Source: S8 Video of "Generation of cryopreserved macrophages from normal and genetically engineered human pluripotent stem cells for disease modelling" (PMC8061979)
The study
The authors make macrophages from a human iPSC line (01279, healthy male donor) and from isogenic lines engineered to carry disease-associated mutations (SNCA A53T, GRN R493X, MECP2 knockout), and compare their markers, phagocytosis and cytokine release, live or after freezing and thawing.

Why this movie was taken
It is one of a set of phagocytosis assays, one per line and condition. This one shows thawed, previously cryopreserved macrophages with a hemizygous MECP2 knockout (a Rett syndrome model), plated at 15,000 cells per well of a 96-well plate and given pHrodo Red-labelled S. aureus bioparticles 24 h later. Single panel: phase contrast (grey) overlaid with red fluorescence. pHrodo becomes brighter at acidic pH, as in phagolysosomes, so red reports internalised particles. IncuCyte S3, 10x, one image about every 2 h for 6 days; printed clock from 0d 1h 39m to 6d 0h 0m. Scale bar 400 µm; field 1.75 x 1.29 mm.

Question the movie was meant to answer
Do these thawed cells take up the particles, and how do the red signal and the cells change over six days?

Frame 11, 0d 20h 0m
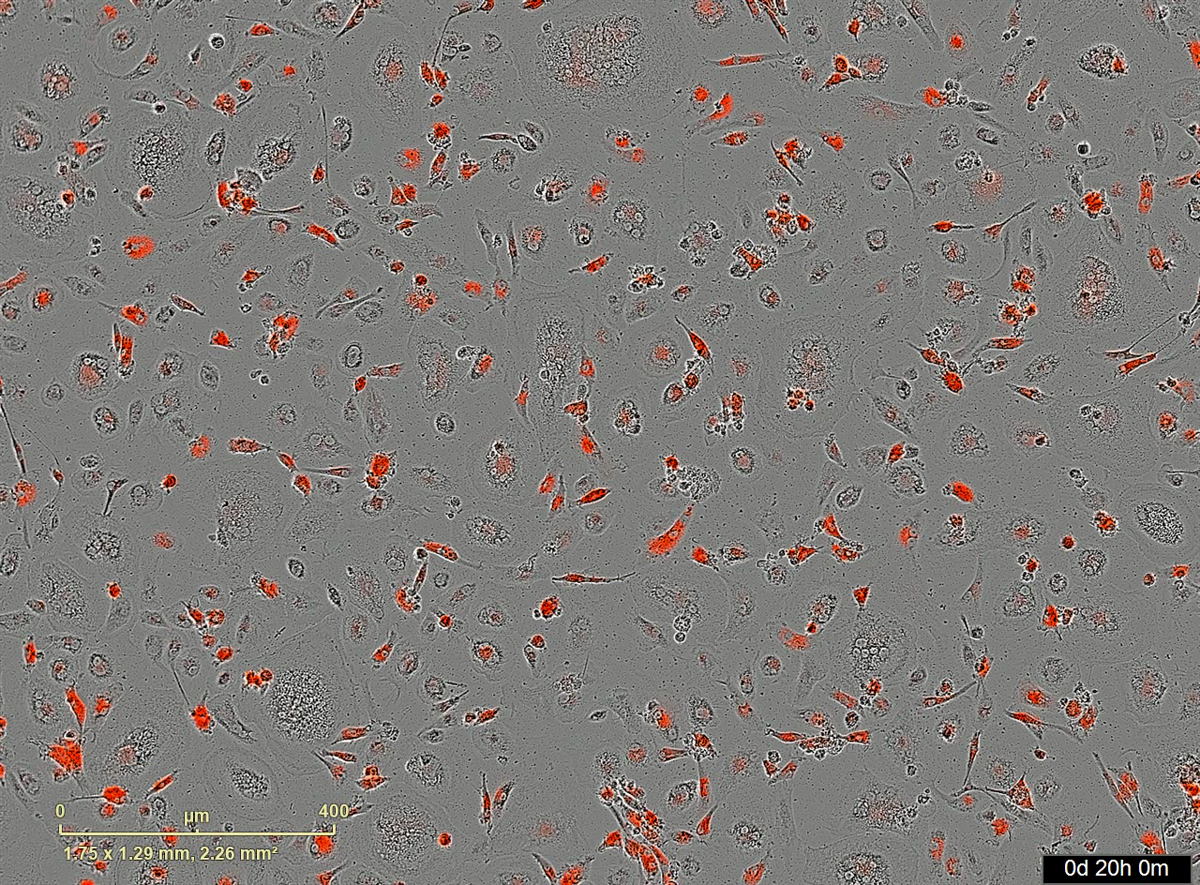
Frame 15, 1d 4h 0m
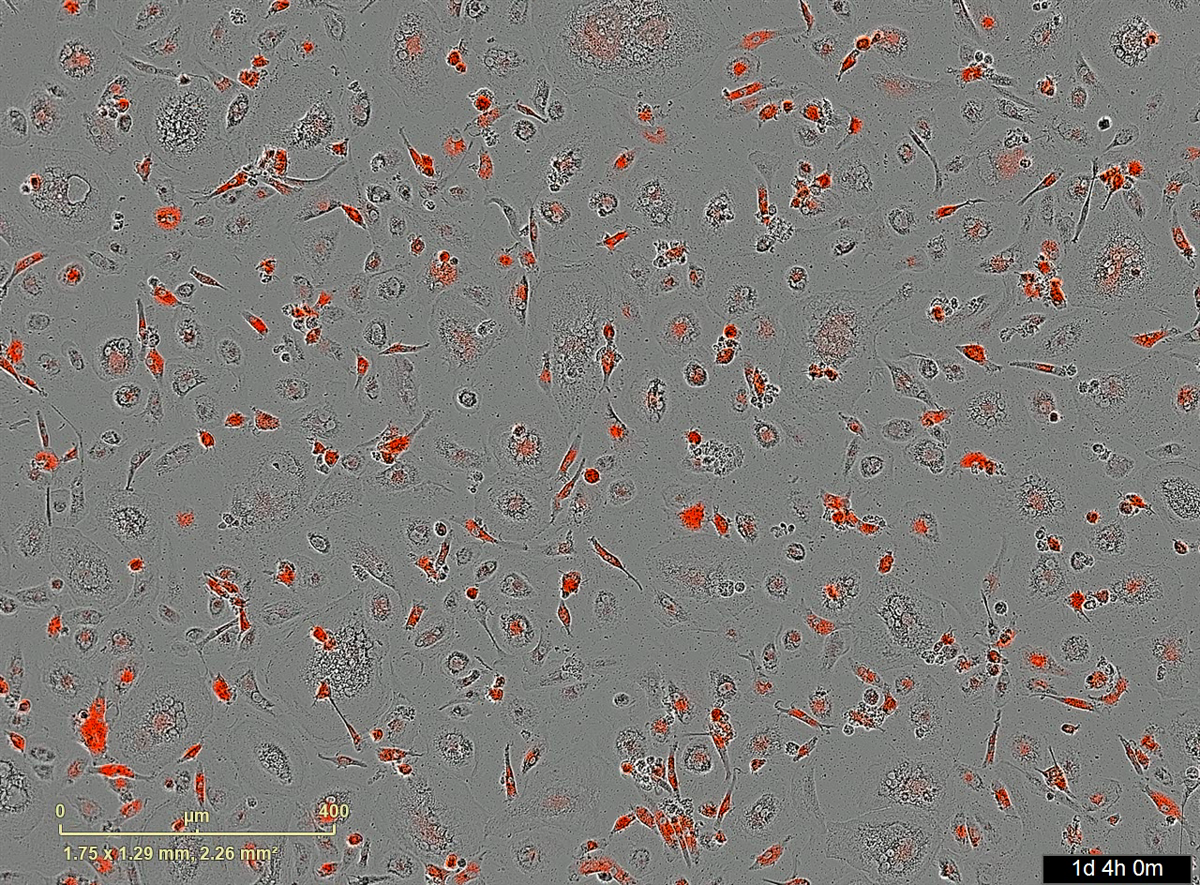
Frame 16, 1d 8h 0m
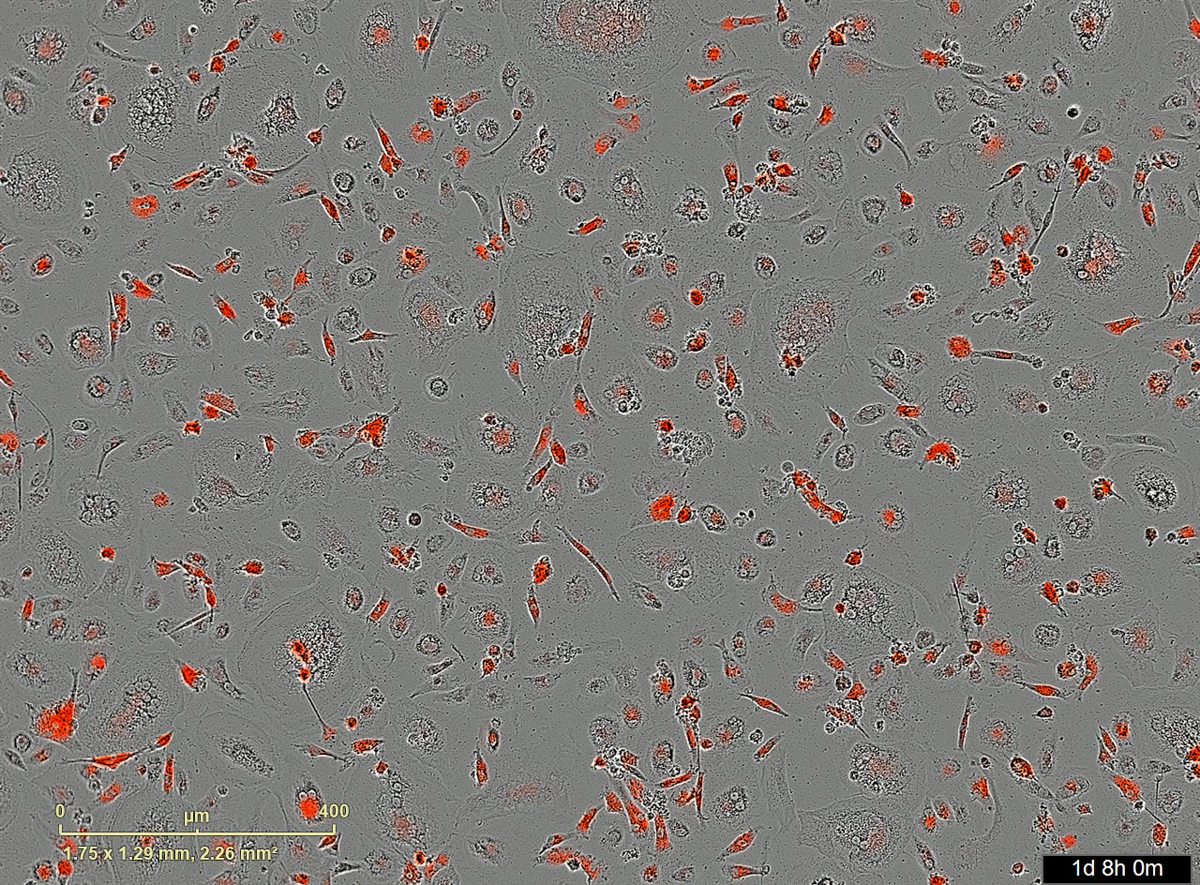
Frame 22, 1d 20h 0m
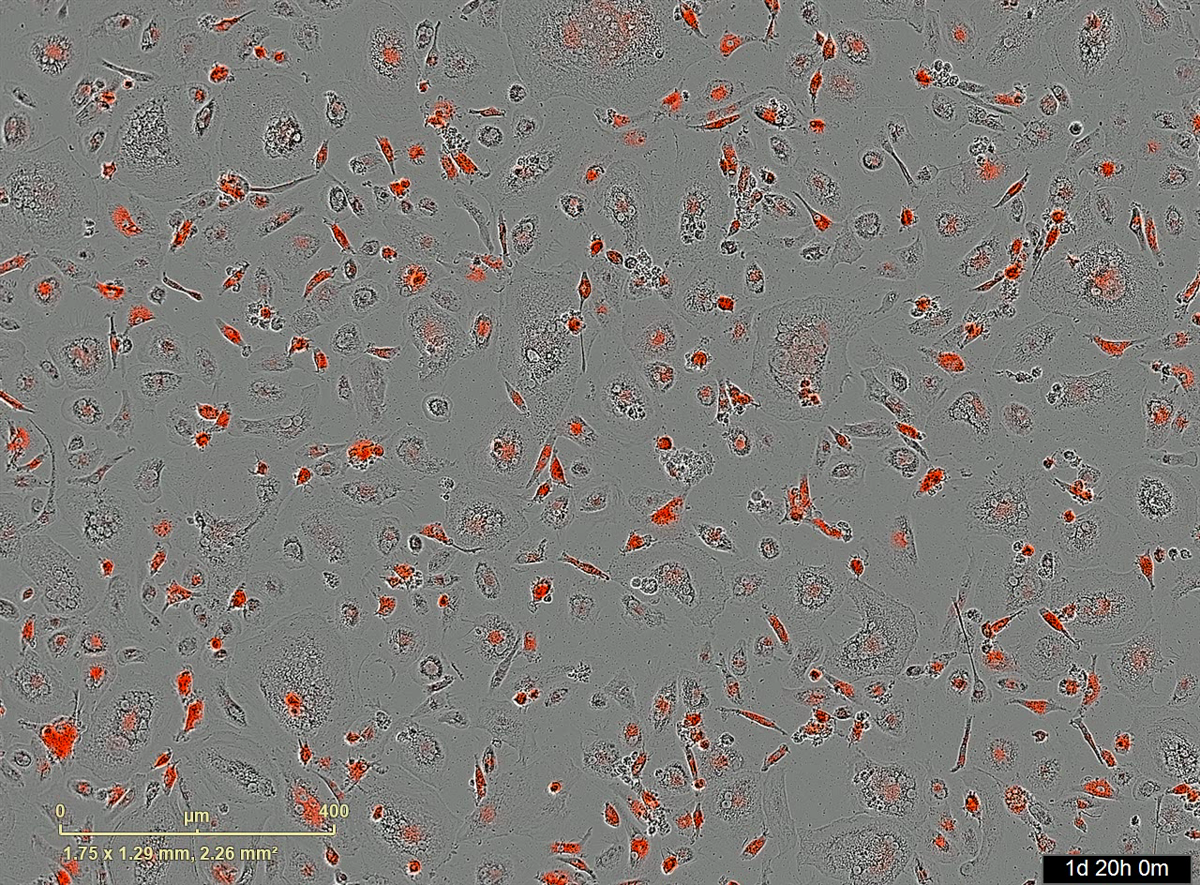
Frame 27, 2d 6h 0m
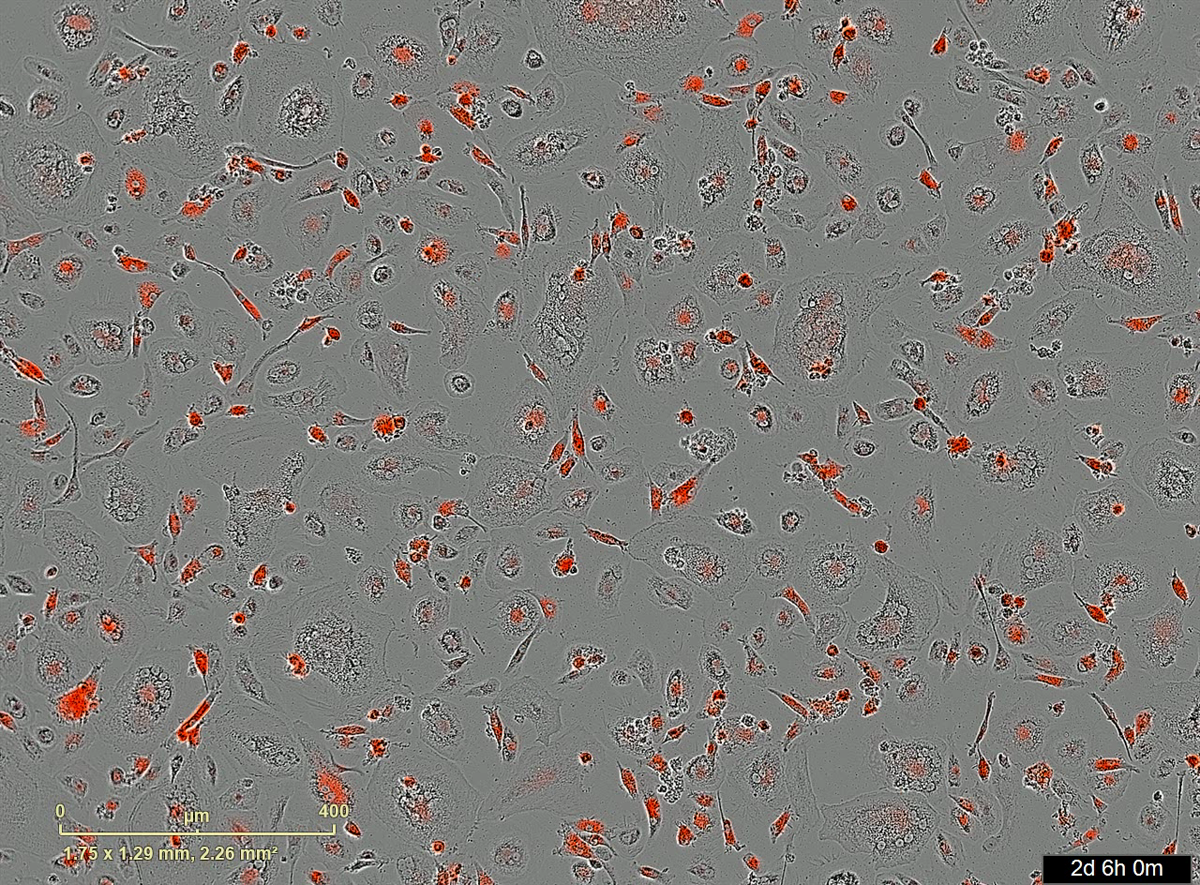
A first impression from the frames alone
Small loaded macrophages stay with particular giants for days and move round the vacuole mass. Frames: one or two compact pHrodo-positive bodies are on or beside the large vacuolated giant in almost every sampled image from 20 h to 6 d. They lie at its upper left, then over it, below, left, upper left, below again, right and upper right, and finally under the arch. The left-edge giant similarly has loaded bodies at its vacuole mass from about 2 d to 6 d. The notes treat these as repeated crawling contacts. A relationship lasting days while the position on the giant keeps changing is a stronger pattern than chance contact. Established knowledge: macrophages use adhesion and chemotaxis, prey on damaged cells, and can live inside other cells (emperipolesis or entosis). Inference: the giant may attract or retain its companion, or the body may be confined in or under the thin skirt. Two-hour sampling does not prove it is always the same body.

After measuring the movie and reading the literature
Small macrophages stay on some giants for days
On 4 of 15 hand-picked giant macrophages in this movie, and on 2 of 11 in a movie of unmutated cells, small particle-loaded bodies stayed in place for about two to six days, but whether the giant holds them there is untested.

Controls first. I did not run equal-area zones round ordinary cells or displaced giants, and approach, viability and depth cannot be read from these images. What follows is a pattern, with its cause untested.

Small loaded bodies stay with some giant macrophages for days: 4 of 15 hand-picked giants here had one for about two days or more. After stage jumps were corrected, I followed the companion of the lower-left giant through all 62 frames from 11 to 72. This two-lobed, bright-edged body starts at upper left, crosses the vacuole mass, swings below, left, below and right, and ends under the arch. The left giant gains one body near frame 24 and another at 32, and carries the pair to the end. A third giant has a cluster from frame 2 to 72.

Is that beyond slow neighbours? Only partly. Among 118 loaded bodies followed the same way, the median stayed within 39 px of its mean position. The 14 fast ones had a median of 48 px; the main companion, with the largest steps of all, had 57 px, so it is no more confined than other fast bodies. Lab-frame walks give P = 0.047 for it and 0.52 for the left pair. Measured against its own giant, it stays closer than same-step walks (P = 0.0004), but this fades with wider limits (0.057 at 80 px), and error in the giant's centre favours small values. The third giant gives 0.055. Thus 2 of 4 tracked companions, counting one in S2 (P = 0.0002), pass the favourable test.

The pattern recurs in 2 of 4 other movies opened. In thawed unmutated cells, 2 of 11 giants had lasting loaded companions, so MECP2 loss is not required. In thawed SNCA cells a mostly unlabelled cluster rides one giant, so loading is not required either. Some companions leave.

Lasting adhesion to the giant's surface or flank is the best reading. At frames 69-72 the companion lies partly outside the retracting giant, against a sealed-in body. Its red falls 39%, like the field's 41%, which fits life without proving it. Passive remnants and chance contact remain serious rivals; attraction is untested.

The paper plots only total red. The nearest paper opened describes monocytes contacting osteoclasts before fusion. What is left as new is multi-day, unfused contact with changing position, after only three searches. Confocal stacks with viability and membrane labels would decide.

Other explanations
1. Slow, locally confined motion with chance contact (about 25%). For: most bodies, fast ones included, stay within 71 px of their mean for five days; lab-frame tests marginal or null. Against: visible stay at a moving, reshaping giant; giant-frame P = 0.0004 (A) and 0.0002 (S2), with the bias noted.
2. Passive cargo: dying cells or remnants stuck to the giant and moved by its surface flow (about 30%, within or beside the adhesion reading). For: rounded, pale clusters behave likewise. Against: spiky outline; red decays no faster than the field.
3. Inside or under the giant, emperipolesis or entosis (about 10%). For: bodies overlie the mass at 16-22. Against: A lies partly outside the cell edge at 12-14 and 69-72. Under the skirt cannot be excluded without z.
4. Stalled pre-fusion contact, a form of live adhesion; no fusion seen for A, B or G3, but membranes and nuclei are unlabelled.
5. Tracking or stage artefact (under 5%): jumps corrected, tracks overlaid; only 16-22 ambiguous.

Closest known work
PMC7554939 (opened, passages only): review of osteoclast and macrophage multinucleation. Same: live imaging of mononuclear cells that migrate, collide and detach, rarely fusing; monocytes with osteoclasts put filopodia and protrusions on the osteoclast surface before fusion. Left as new: unfused contact lasting about 2-6 days with the body changing position on the giant. PMC11600601, PMC9035892 (not opened; listing): macrophage fusion in general. PMC5774352 (not opened; listing): emperipolesis, a living cell inside another; here A lies partly outside. Only three searches were made and one paper opened, so absence from print is weakly tested.

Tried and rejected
A 20 px linker broke fast tracks and biased the field to slow cells; replaced by one local follower for companions and field. Lab-frame walk tests were marginal for A and null for B; the giant-frame test came afterwards, so it is a second choice of test. Its limit was the observed maximum in a check but fixed limits of 50, 60 and 80 px in a check (A 0.0004, 0.006, 0.057; B 0.17, 0.35, 0.65): A's result fades as the limit widens. First tracker failed. First S2 seed followed a neighbouring cell and was replaced. Re-seeded, its mean step of 11.6 px is near the top of the S2 field (95th percentile 11.8), not above it. Not run: equal-area and displaced-giant controls, blinded census.

